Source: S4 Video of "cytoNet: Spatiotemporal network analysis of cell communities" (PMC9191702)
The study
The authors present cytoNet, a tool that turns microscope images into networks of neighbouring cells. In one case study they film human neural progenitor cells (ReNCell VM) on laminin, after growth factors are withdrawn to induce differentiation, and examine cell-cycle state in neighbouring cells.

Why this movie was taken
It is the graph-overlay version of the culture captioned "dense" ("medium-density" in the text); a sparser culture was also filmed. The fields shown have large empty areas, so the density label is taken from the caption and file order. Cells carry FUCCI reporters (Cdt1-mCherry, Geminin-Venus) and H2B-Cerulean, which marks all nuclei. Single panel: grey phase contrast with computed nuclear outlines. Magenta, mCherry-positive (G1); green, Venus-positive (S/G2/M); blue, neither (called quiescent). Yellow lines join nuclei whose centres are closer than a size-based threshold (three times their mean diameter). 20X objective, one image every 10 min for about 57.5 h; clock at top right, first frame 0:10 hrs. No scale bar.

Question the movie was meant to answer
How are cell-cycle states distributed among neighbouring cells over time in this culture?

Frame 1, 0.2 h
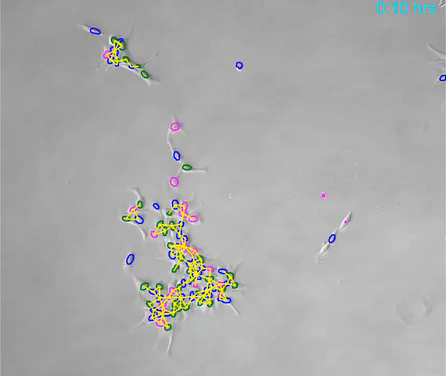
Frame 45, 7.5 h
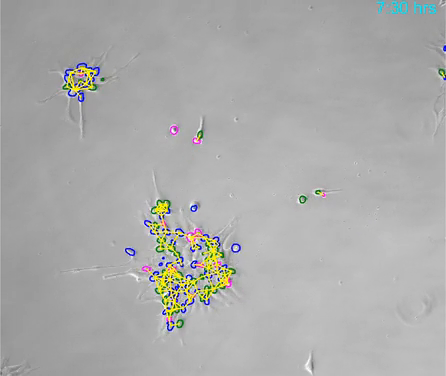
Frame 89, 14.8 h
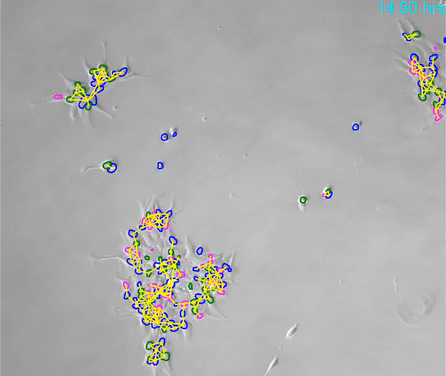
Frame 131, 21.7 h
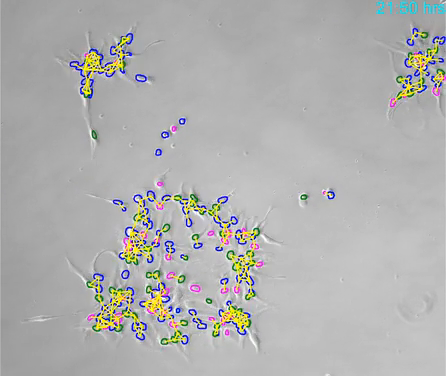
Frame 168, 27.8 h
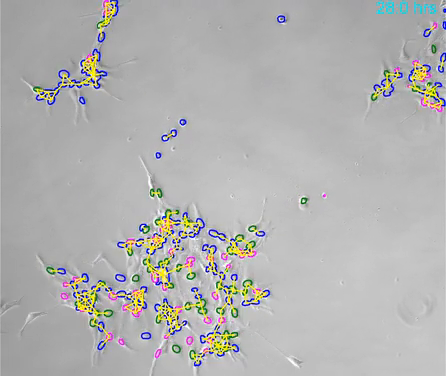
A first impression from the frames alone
Cells alone early in the movie tend to end as motionless rounded bodies, while grouped cells and later travellers survive. Frames: in the first hours several cells sit outside groups, in the chain above the colony and as a crawling pair on the right. By about 8 h the right-hand pair have become stationary rounded bodies. By about 15 h the upper chain is largely stationary small bodies that remain for the rest of the movie. Few cells in the clusters visibly share this fate, and later lone cells (after about 30 h) crawl for hours without arrest. Established knowledge: neural progenitors at low density can depend on factors made by neighbours, especially without added growth factors. Inference: neighbourhood may first act on survival rather than on cell-cycle state. Selective loss of isolated cells would bias comparisons of state with neighbour number. Exceptions exist: a satellite group above the colony includes a dividing cell at about 16.7 h, and a lone cell left of the colony persists.

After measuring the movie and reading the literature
Some lone progenitors die; survivors tow rounded neighbours
Five of ten human neural progenitors that began the two films alone rounded up and stopped for good, but only one of three still bodies above the colony was a cell that had stopped in place there, groups left bodies too, and other lone cells divided, so the films do not show that being alone is what kills them.

What cannot be tested comes first: deaths inside the dense colony cannot be counted under the overlay, and no death dye was used. The claim that grouped cells are spared therefore has no measured basis, and the sparse film speaks against it.

Early in the films several progenitors sit alone on bare laminin, and five of ten that I could follow round up for good (interval for the nine outlined ones 0.21-0.86). The top cell of the chain retracts at 2.7 h and is then fixed; its mCherry vanishes within 20 min at about 8.7 h, as expected of lysis. The two right-hand cells round at 5-6 h and 8 h. A lone sparse cell does so by 2.3 h.

Tracing the three still bodies above the colony backwards, only one is a chain cell that stopped in place. One is first seen at the colony edge and moves up in jumps; one is dropped by a moving pair. Of the four chain cells, one arrests, one joins the group, one rounds and is carried off, and its carrier divides. Two other solitary cells, unoutlined, also divide. Both founding groups in the sparse film leave bodies, and two new lone bodies fix there at 49-51 h.

My best account is general early death, visible in the open and hidden in or shed from groups. An isolation penalty is not excluded. I had thought that surviving loners might lack reporters and so escape light damage; fluorescence showed Venus in both, which weakens that rival. Both right-hand cells touched the same speck before rounding, recalling neurons that die after touching corpses in PMC3312890, but a carrier joined to a rounded cell for 9 h lived.

The more unusual sight is that carrier. It stays about 8 px from its rounded partner in 53 of 57 frames, travels a net 111 px, and enters mitosis at f98-102. A second towing event occurs in the sparse film. Astrocytes drag corpses, so this is a new case of a known kind, seen twice, with one division. That the cargo is dead, engulfed or actively pulled is untested; its mCherry showed no abrupt loss while it could be followed.

The paper reports cell-cycle similarity only and does not mention death. Its overlay colours bodies and debris as cells, many of them quiescent. A caspase or membrane dye, a dark control and lineage tracking would settle the question.

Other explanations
1. Isolation reduces survival. For: 5 of 10 lone starters arrest; density-dependent survival of neurons is established, and neurosphere-secreted survival factors are reported. Against: three solitary cells divide; groups leave bodies; the right pair were linked neighbours at f6-13 before dying. About 0.25 as main cause.

2. Light damage in reporter-bearing cells. For: phenol red-free DMEM/F12 and repeated fluorescence; the two unoutlined loners have too little H2B-Cerulean to be outlined. Against, from my own check: those two are not reporter-free. Green above background is 43 for the dense one at f55 (outlined green nuclei median 41, empty areas 4-5; 4 at f58) and 85 for the sparse one (empty 4-8). Outlined cells also multiply. No dark control. About 0.1.

3. Contact-induced death. For: 2 of 2 right-hand cells touch the same bright speck at f26-28 and f42-48 and round up within about 1.5 h. Against: n = 2; the speck may be inert; the chain's carrier cell touched the dying top cell at f18-21, stayed joined to a rounded cell for 9 h, and divided. About 0.1 overall.

4. Rounded but alive. Against: 20-50 h without movement or division in the fixed bodies. Below 0.05, except that the towed bodies are less certain.

5. Stage or focus artefact. Against: bodies jitter like the fixed speck. Below 0.02.

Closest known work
Nearest, opened: PMC3312890. Mouse neural stem-cell-derived cultures: astrocytes adhere to corpses with their processes, drag them towards the cell body and engulf them; 21 of 26 neurons touching free corpses died, most within 4 h. Same: rounding after contact; dead cells moved by live neural cells. Different: scratch injury, differentiated cells, and astrocytes that did not migrate. Left as new: a migrating human progenitor travelling with a rounded partner for hours, and dividing in that state.
Opened: PMC12465337. Light-stressed human neurons; cites sparse cultures as vulnerable and reports rapid death at low density in pilot data, but its higher density did not significantly extend viability. No single-cell fates.
Opened: PMC9179342. Density changes human NPC gene expression and fate; the passages read do not measure survival by neighbour number.
Not opened (search openings only): PMC3001889 (secreted factors support neural stem cell survival), PMC4110749 (human ES cell density and contact), PMC6695441 (non-professional phagocytosis is general), PMC11432084 (phenol red-free DMEM more photosensitizing).

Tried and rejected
Automatic search for immobile outlines: finds the visible bodies and the fixed speck (positive control) but cannot work inside the colony. First tracker of the towing pair lost it after 15 frames; replaced in a check. Checks failed on code errors. Cargo mCherry followed only f41-57: it rises from 22 to 49 at f45 and is 29-37 after f47, with no abrupt loss; later frames lost. Brief floating outlines (7 of nuclear size by f95) were not used as shed dead cells because their origin is unknown. A lone-versus-colony Fisher test was not done because colony deaths are unobservable. The idea that surviving loners lack reporter was tested and rejected: both carry Venus. S1 has strongly varying display scaling, so its intensities were compared only within one frame.

